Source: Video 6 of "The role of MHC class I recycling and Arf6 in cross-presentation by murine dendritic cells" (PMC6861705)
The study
The authors test how MHC class I molecules move through the endocytic pathway of mouse dendritic cells, and whether the small GTPase Arf6 plays a part in this and in cross-presentation of different forms of the antigen ovalbumin (OVA).

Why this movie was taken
It is the soluble-antigen condition, alongside movies of cells given OVA-antibody immune complexes. Live cells of the mouse dendritic cell line DC 2.4 express Arf6 fused to mCherry (shown in red) and were given soluble DQ-OVA at 200 μg/ml at 37°C and 5% CO2. DQ-OVA (presumably the green channel) is self-quenched and becomes fluorescent when it is degraded. Single panel, one optical plane, one image every 30 s. Recording started 20 min after OVA was added. The printed min:sec clock starts at 20:00 and appears to restart after 60 min, so the final 05:00 most likely means 65 min. No scale bar is shown.

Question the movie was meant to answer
Where are the OVA signal and Arf6 in the cells over time, and does either change position relative to the other?

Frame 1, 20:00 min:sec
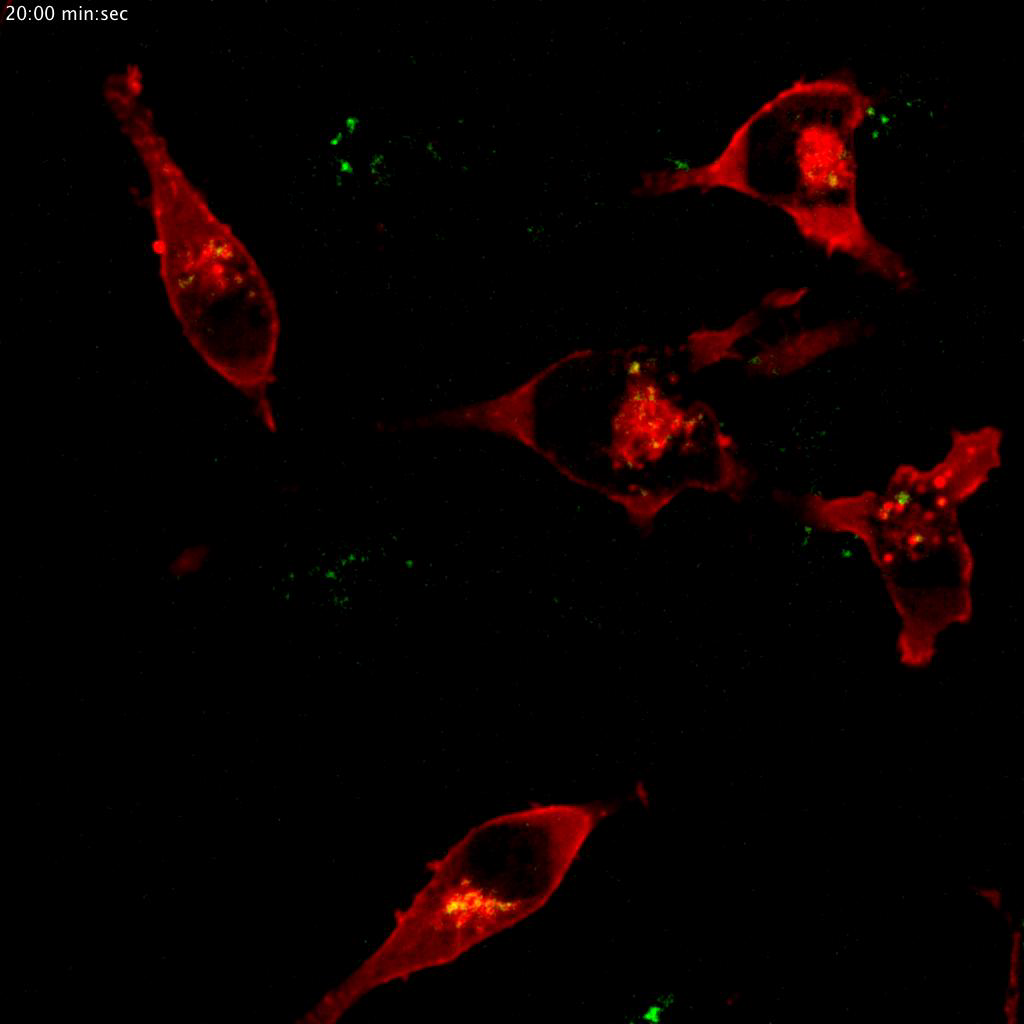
Dendritic cells sample soluble protein by fluid-phase uptake and receptors such as the mannose receptor, then cut it into peptides; in cross-presentation, some of these are loaded onto MHC class I for CD8 T cells. Arf6, a small GTPase, is known from other cells to control actin at the surface and the return of clathrin-independent cargo, including MHC I, to the plasma membrane. The movie asks whether OVA being degraded meets Arf6 membranes. Because DQ-OVA lights up only once cleaved, it reports proteolysis, not all the antigen taken up.

At 20 min, degradation has already begun. Arf6-mCherry lines the plasma membrane and protrusions and, in several cells, fills a dense cluster beside the dark nucleus, probably the pericentriolar recycling compartment. Small OVA puncta lie within or next to this cluster, most strongly in the lowest cell, so antigen has probably reached endosomes near the cell centre. Overlap at this resolution could mean shared membrane or just crowding. The rightmost cell instead carries round Arf6-bright vesicles, perhaps swollen endosomes or an effect of overexpression. Groups of OVA puncta with no Arf6 outline around them probably sit in neighbouring cells that do not express the fusion.

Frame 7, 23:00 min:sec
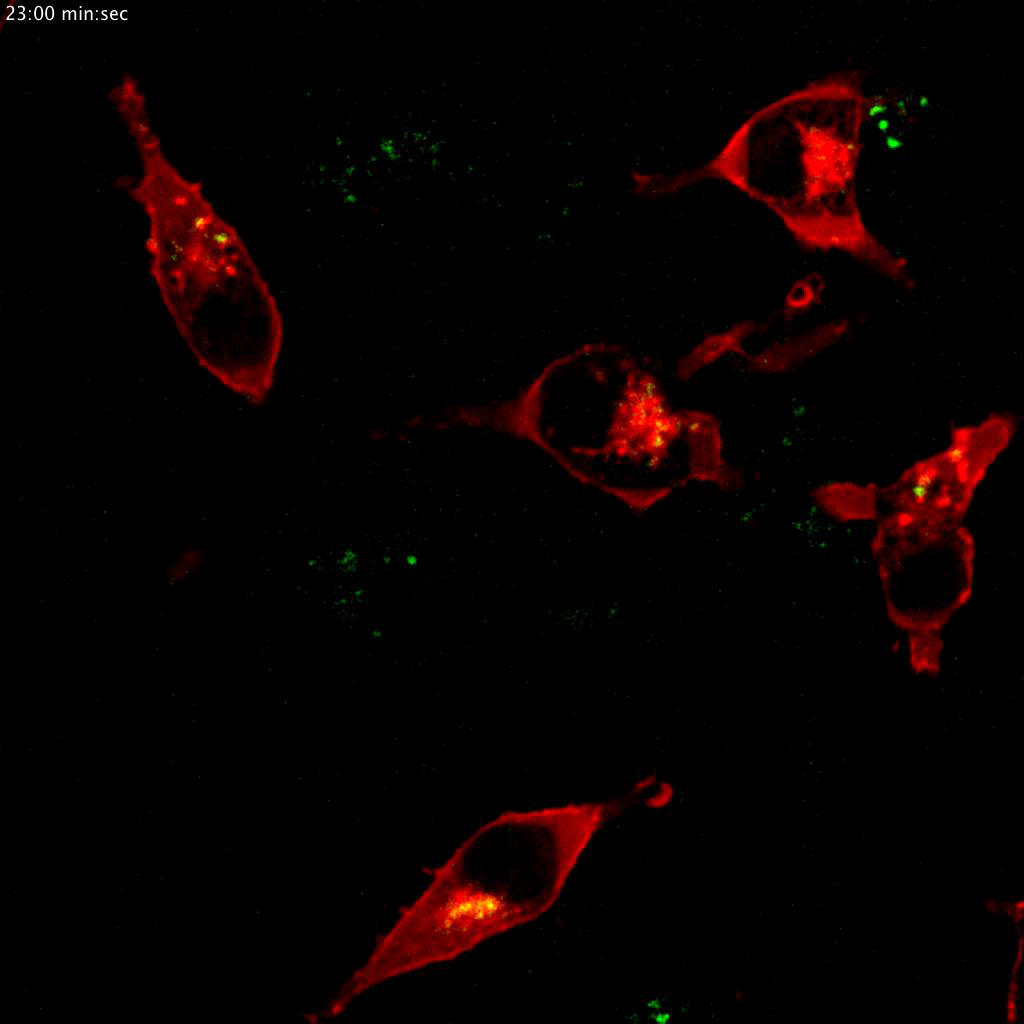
The dendritic cells keep remodelling their edges while OVA degradation continues deeper inside. Arf6-rich membrane at the tip of a process above the central cell curls, loosens and curls again from one image to the next, ending as a closed-looking ring, and the lowest cell's upper tip also ends in a hook. These are probably actin-driven ruffles folding into cups, the kind of movement that supports macropinocytosis. Uptake itself is not shown, since intact DQ-OVA is dark.

The Arf6 cluster beside the nucleus stays put, and OVA puncta shift within and around it without a lasting move toward or away from it. In the rightmost cell, the round Arf6 vesicles rearrange and some become elongated, so they are mobile compartments rather than inert aggregates. Beside the upper right cell, OVA puncta with no surrounding Arf6 become larger and brighter over several images, consistent with continued proteolysis or endosome fusion, although movement into the optical plane could contribute. Such OVA signal without visible Arf6 probably belongs to a non-expressing neighbour, so it says little about whether degradation needs Arf6.

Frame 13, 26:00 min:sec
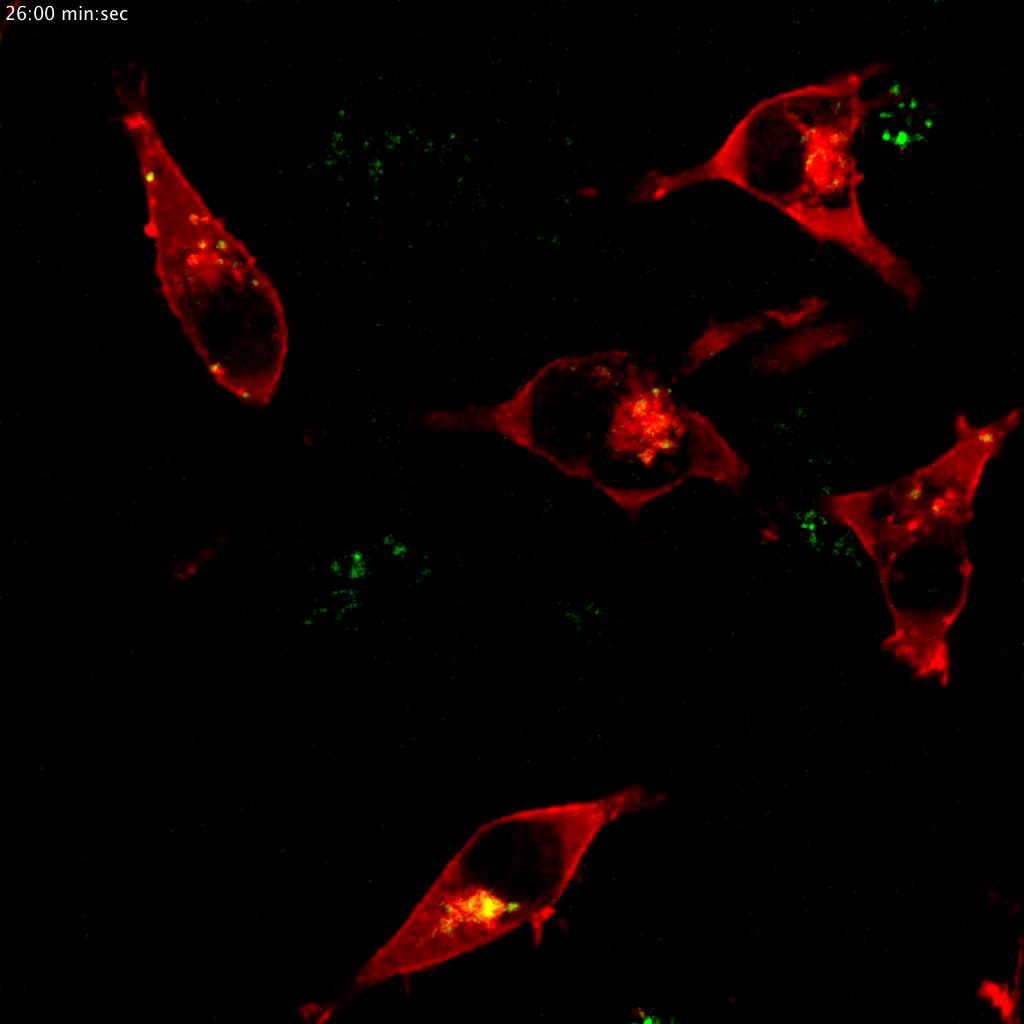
The dendritic cells step up OVA proteolysis at the central Arf6 compartment while some OVA-degrading vesicles appear further out. In the lowest cell, OVA signal over the Arf6 cluster roughly doubles between 23:00 and 25:00, then holds. The Arf6 signal changes much less, so faster proteolysis or arriving endosomes explain this better than a focal shift.

In the upper left cell, OVA puncta that were grouped beside the nucleus are now also seen along the cell edge, in the neck of the long process and at the opposite end, several overlapping Arf6. These may be endosomes moving outward along microtubules, or newer peripheral endosomes where proteolysis has just begun. The rightmost cell shows the opposite direction: an OVA punctum partway up its arm reaches the cell body by about 24:30, and another is near the arm tip at 26:00. Neither cell shows antigen returning to the surface.

The ring noted at 23:00 opened into a straight ruffle by the next image, so it was probably a transient fold rather than a sealed macropinosome. The rightmost cell's side process broadens into its body while its lower end spreads into ruffles, consistent with actin-driven remodelling.

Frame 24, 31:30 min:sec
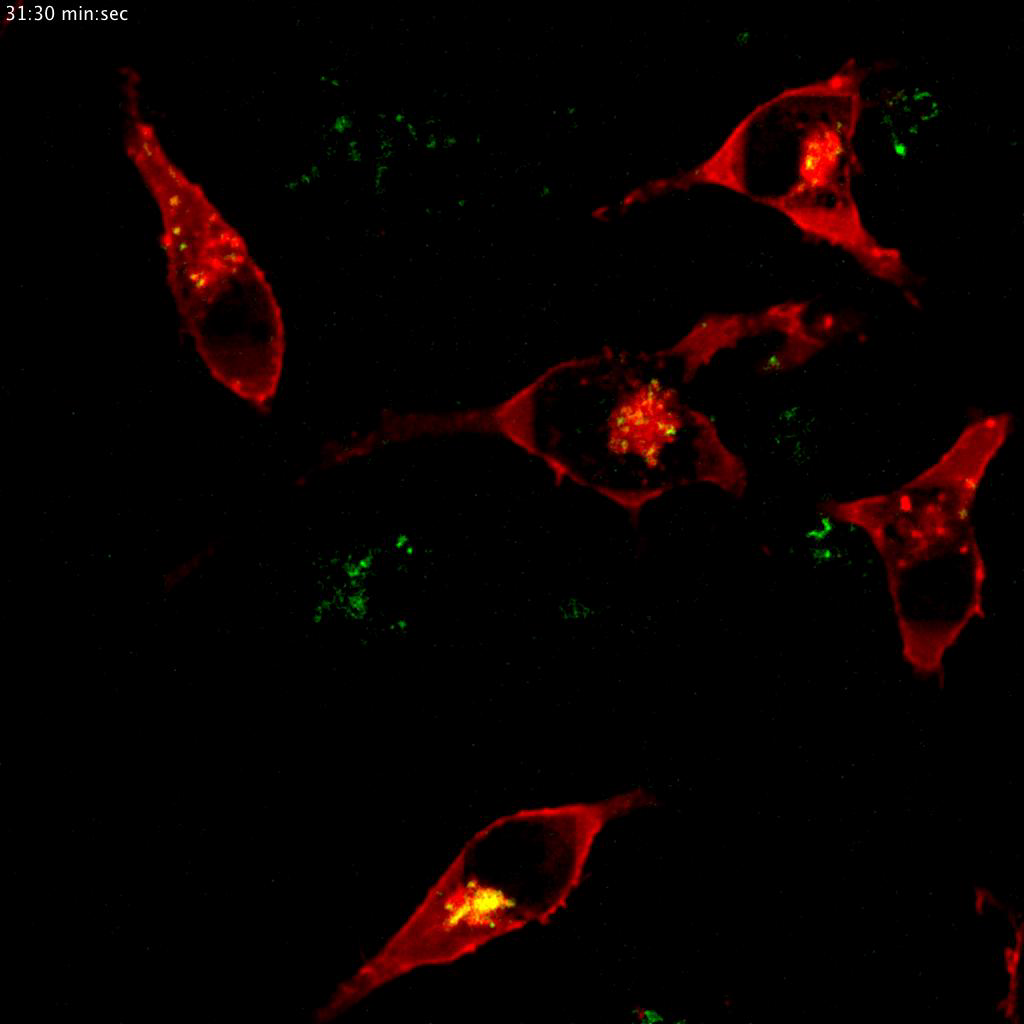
The dendritic cells keep breaking down OVA close to the central Arf6 compartment. In the central cell, small OVA puncta become more numerous across the Arf6 cluster and their total signal nearly doubles; overlap also grows in the upper right cell's cluster, most clearly from 30:00. Proteolysis is probably catching up in endosomes that already crowd there, though vesicles could also have arrived from outside the plane. The lowest cell's strong overlap brightens further beside its nucleus.

The peripheral OVA vesicles do not become a lasting outward flow. The rightmost cell's tip punctum lies near the base of the arm 30 s later, consistent with inward transport, and is no longer distinct by 27:00. The upper left cell's rear puncta come and go, leaving most signal between nucleus and neck at 31:30. This weakens the idea of sustained outward transport.

At their edges, the central cell's paired upper processes come to look joined after repeated curling at the tip, its opposite process lengthens with a ruffled end, and the rightmost cell's lower ruffles smooth into a tapered tail, all consistent with ongoing actin remodelling. OVA signal in apparently non-expressing neighbours also persists, strengthening in the one below and to the left of the central cell.

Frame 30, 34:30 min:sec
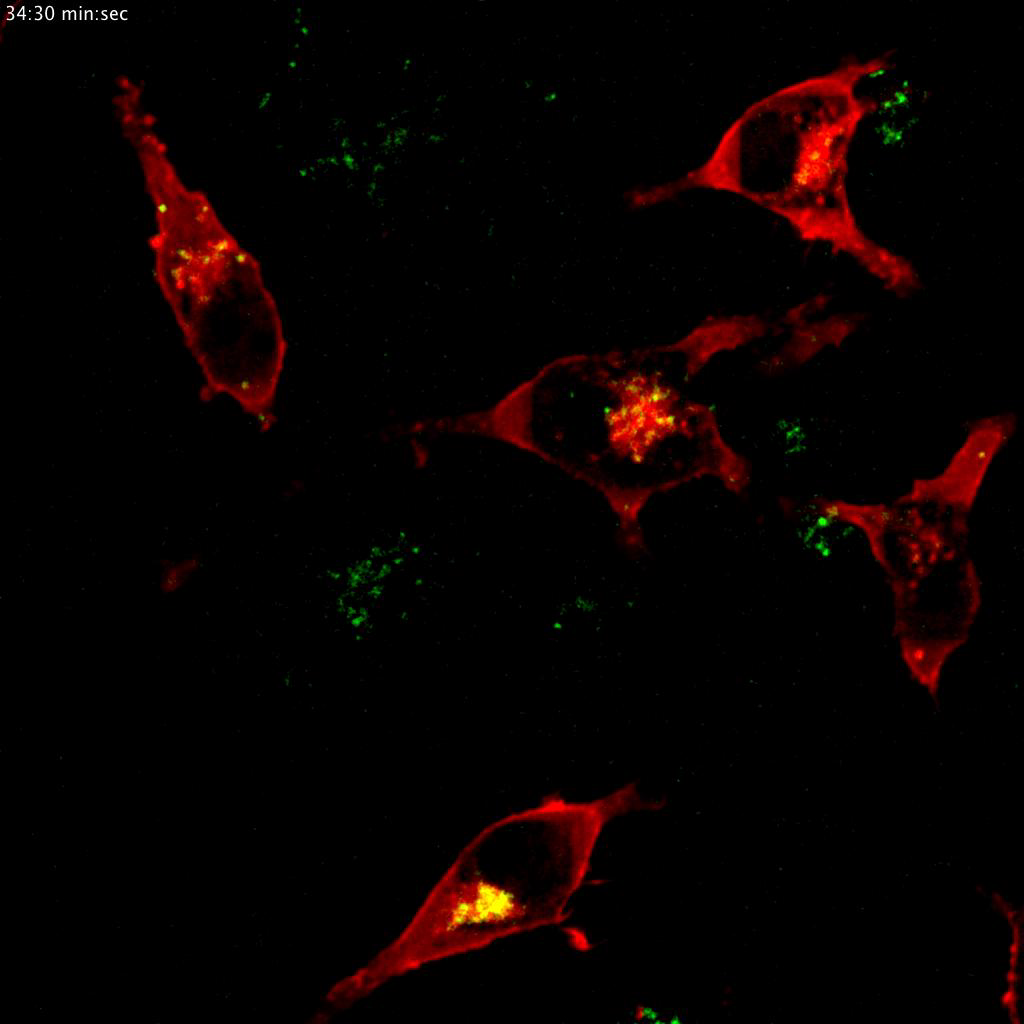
The dendritic cells hold OVA degradation in much the same places while its amount keeps rising, with most at the central Arf6 compartment and a few vesicles at the periphery. OVA signal over the central cell's Arf6 cluster grows by roughly half, its puncta changing arrangement without leaving the cluster, and the lowest cell's overlap brightens slightly beside the nucleus. This fits continued proteolysis in endosomes tethered or cycling near the cell centre, though overlap still does not prove shared membrane.

Peripheral OVA reappears at the upper left cell's rear, in a growing point on the central cell's underside, and in the rightmost cell's side process and upper arm, partly with Arf6. These could be short excursions or newly active endosomes. The rightmost cell's large round Arf6 vesicles become less prominent, probably by dispersal, tubulation or leaving the plane.

The central cell's upper processes separate within a minute, so their apparent joining was temporary contact or overlap. Its opposite process retracts while the underside point extends, and the lowest cell pushes out a side ruffle, showing that actin remodelling continues without the central compartment relocating.

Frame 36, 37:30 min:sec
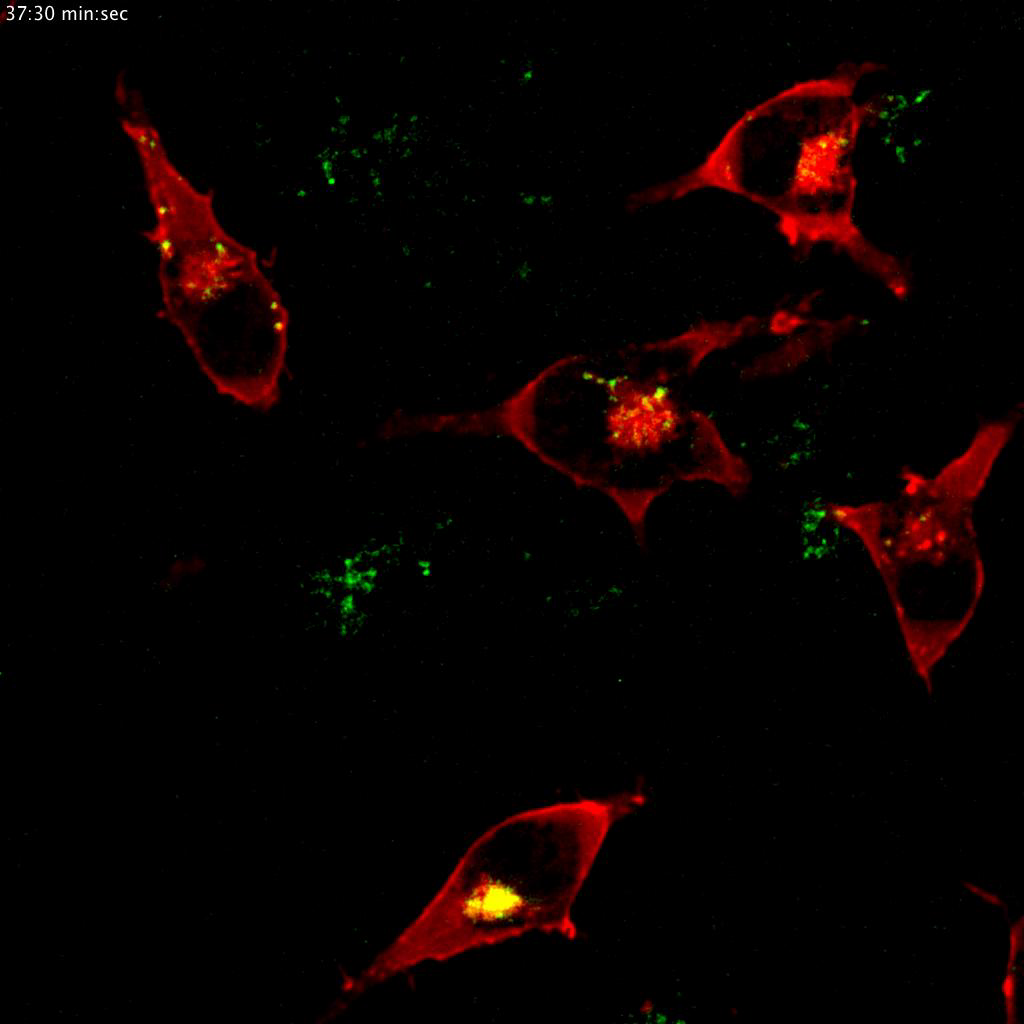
The central dendritic cell now shifts part of its OVA-degrading endosomes to the margin of the Arf6 compartment. Puncta scattered across the cluster at 34:30 gather along its upper rim from about 36:00, and a short chain then reaches past it over the nuclear side, while the cluster itself stays put. The chain's beads carry Arf6 too, more weakly than the cluster but well above the Arf6-channel signal on OVA puncta in non-expressing neighbours. These endosomes therefore seem to keep some Arf6 as they leave, rather than being free of it. The chain could be vesicles on a microtubule track or a tubulating endosome; one plane cannot tell which.

In the upper left cell, OVA similarly thins over the Arf6 cluster while puncta appear along both cell edges and the neck, although fusion with the surface is not shown. The lowest cell does the opposite, its overlap condensing into a rounder mass beside the nucleus, so behaviour differs between cells.

The rightmost cell's round Arf6 vesicles are prominent again, so their earlier fading was probably temporary or focal. The central cell's upper process again curls into a ring-like ruffle.

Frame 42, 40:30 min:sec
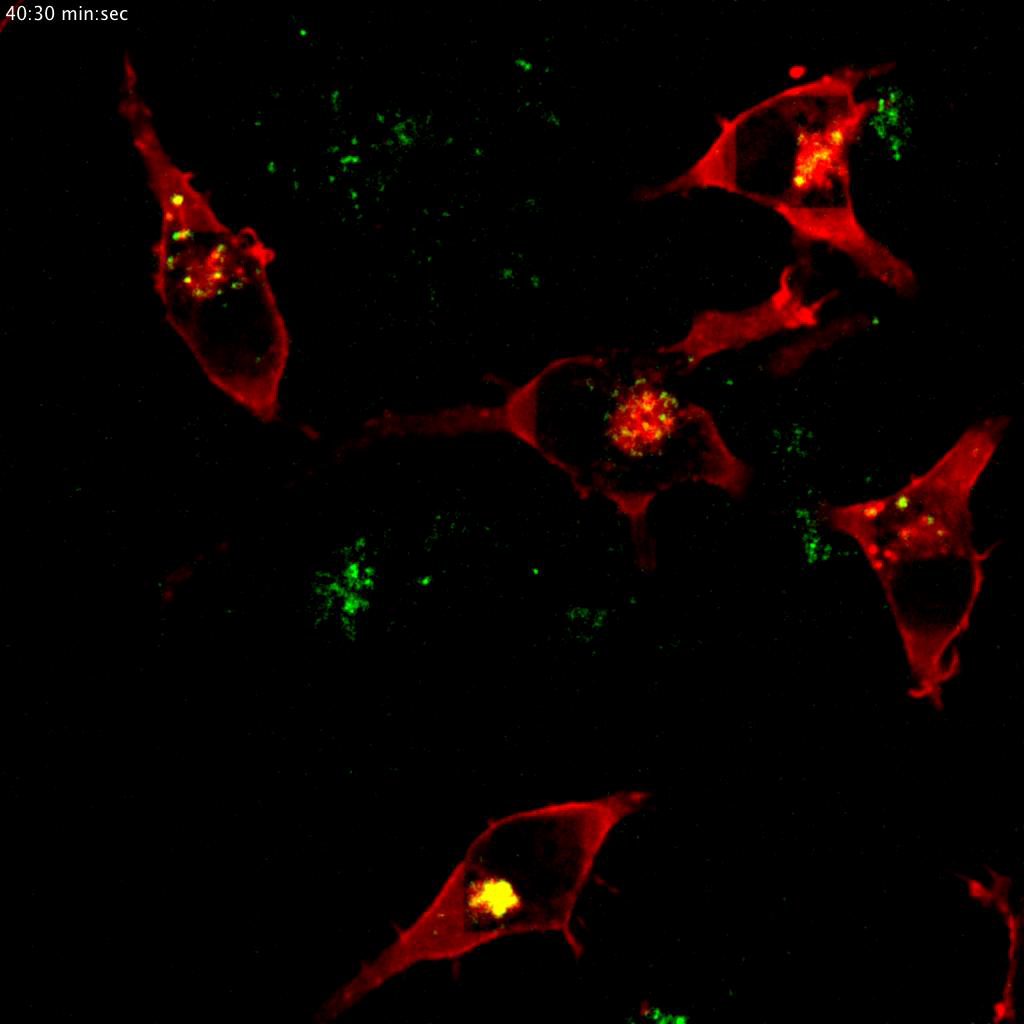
The dendritic cells draw much of their OVA-degrading signal back to the central Arf6 compartment, so the outward shift at 37:30 was temporary. In the central cell the chain over the nuclear side breaks up within about a minute, and puncta again spread across the Arf6 cluster, with a few still outside its rim. The upper left cell loses most OVA from its edges and by 40:30 holds it around the cluster and in the neck. Such quick reversals fit bidirectional microtubule transport, though focal-plane changes could contribute.

The rightmost cell shows inward movement more directly: an OVA punctum overlapping Arf6 travels from the tip of the side process into the body between 37:30 and 39:00. A bright OVA punctum appears near the base of its arm by 40:00, beside rather than clearly inside its round Arf6 vesicles. In the upper right cell, overlap builds from about 39:00 and has roughly doubled by 40:30, probably from endosomes arriving or further proteolysis there. The lowest cell's overlap stays compact.

The central cell's upper ring opens into a fork, then a hook, again a transient ruffle, while the rightmost cell's tail curls.

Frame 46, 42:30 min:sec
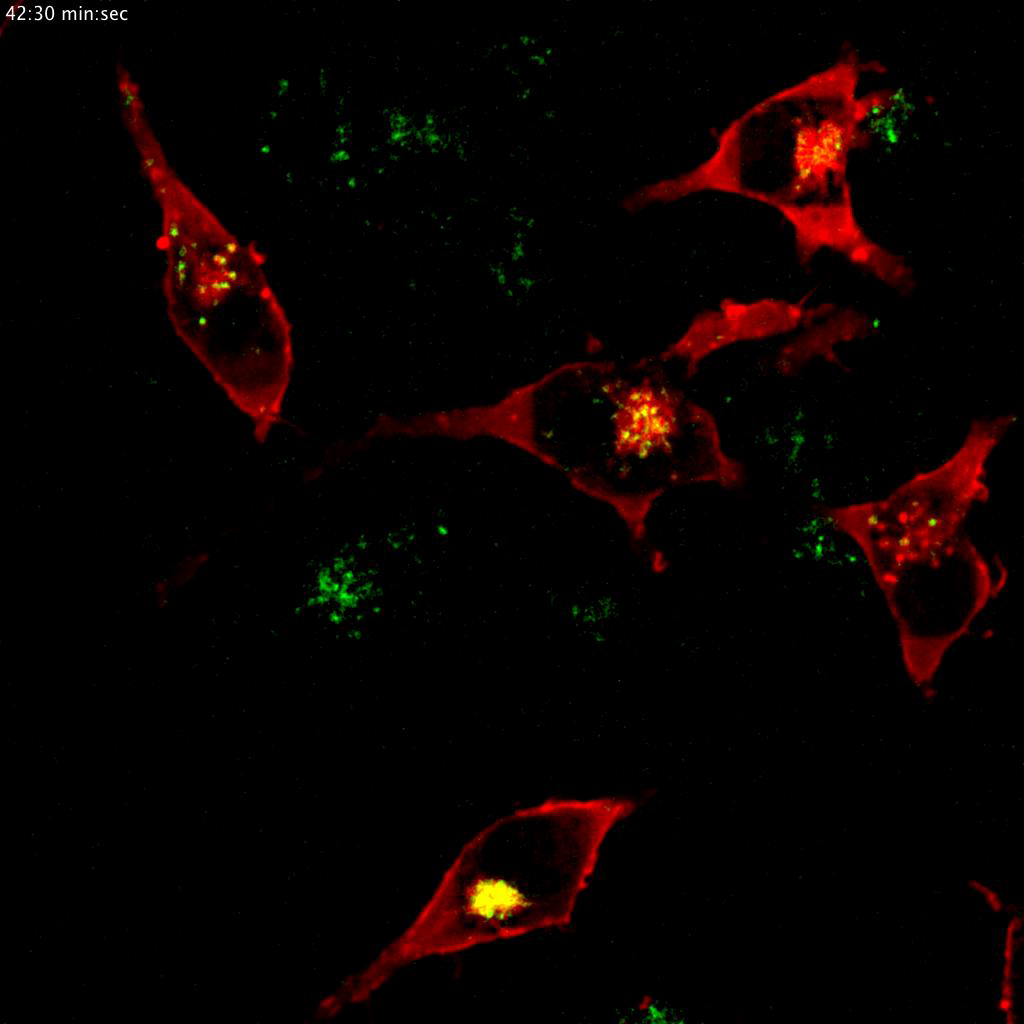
The dendritic cells now differ in how OVA degradation is arranged over central Arf6. In the central cell the overlap builds from about 41:30 into larger, brighter patches inside the cluster, probably as endosomes gather there or proteolysis continues, though a few puncta remain on its nuclear side. In the upper right cell the brightest patches at 40:30 break up into finer puncta spread over the cluster, with no loss of total OVA signal, so endosomes there probably disperse locally rather than leave. The lowest cell's overlap stays compact.

The upper left cell loses its large neck punctum by 41:00, then shows small OVA puncta far out along the process while others remain around the cluster, another likely outward excursion. In the rightmost cell the bright punctum fades and several smaller ones appear among more numerous round Arf6 vesicles, perhaps by fission or focal change. OVA at its side tip is brief and could belong to the touching neighbour.

The central cell's upper hook spreads into a scalloped ruffle that smooths by 42:30.

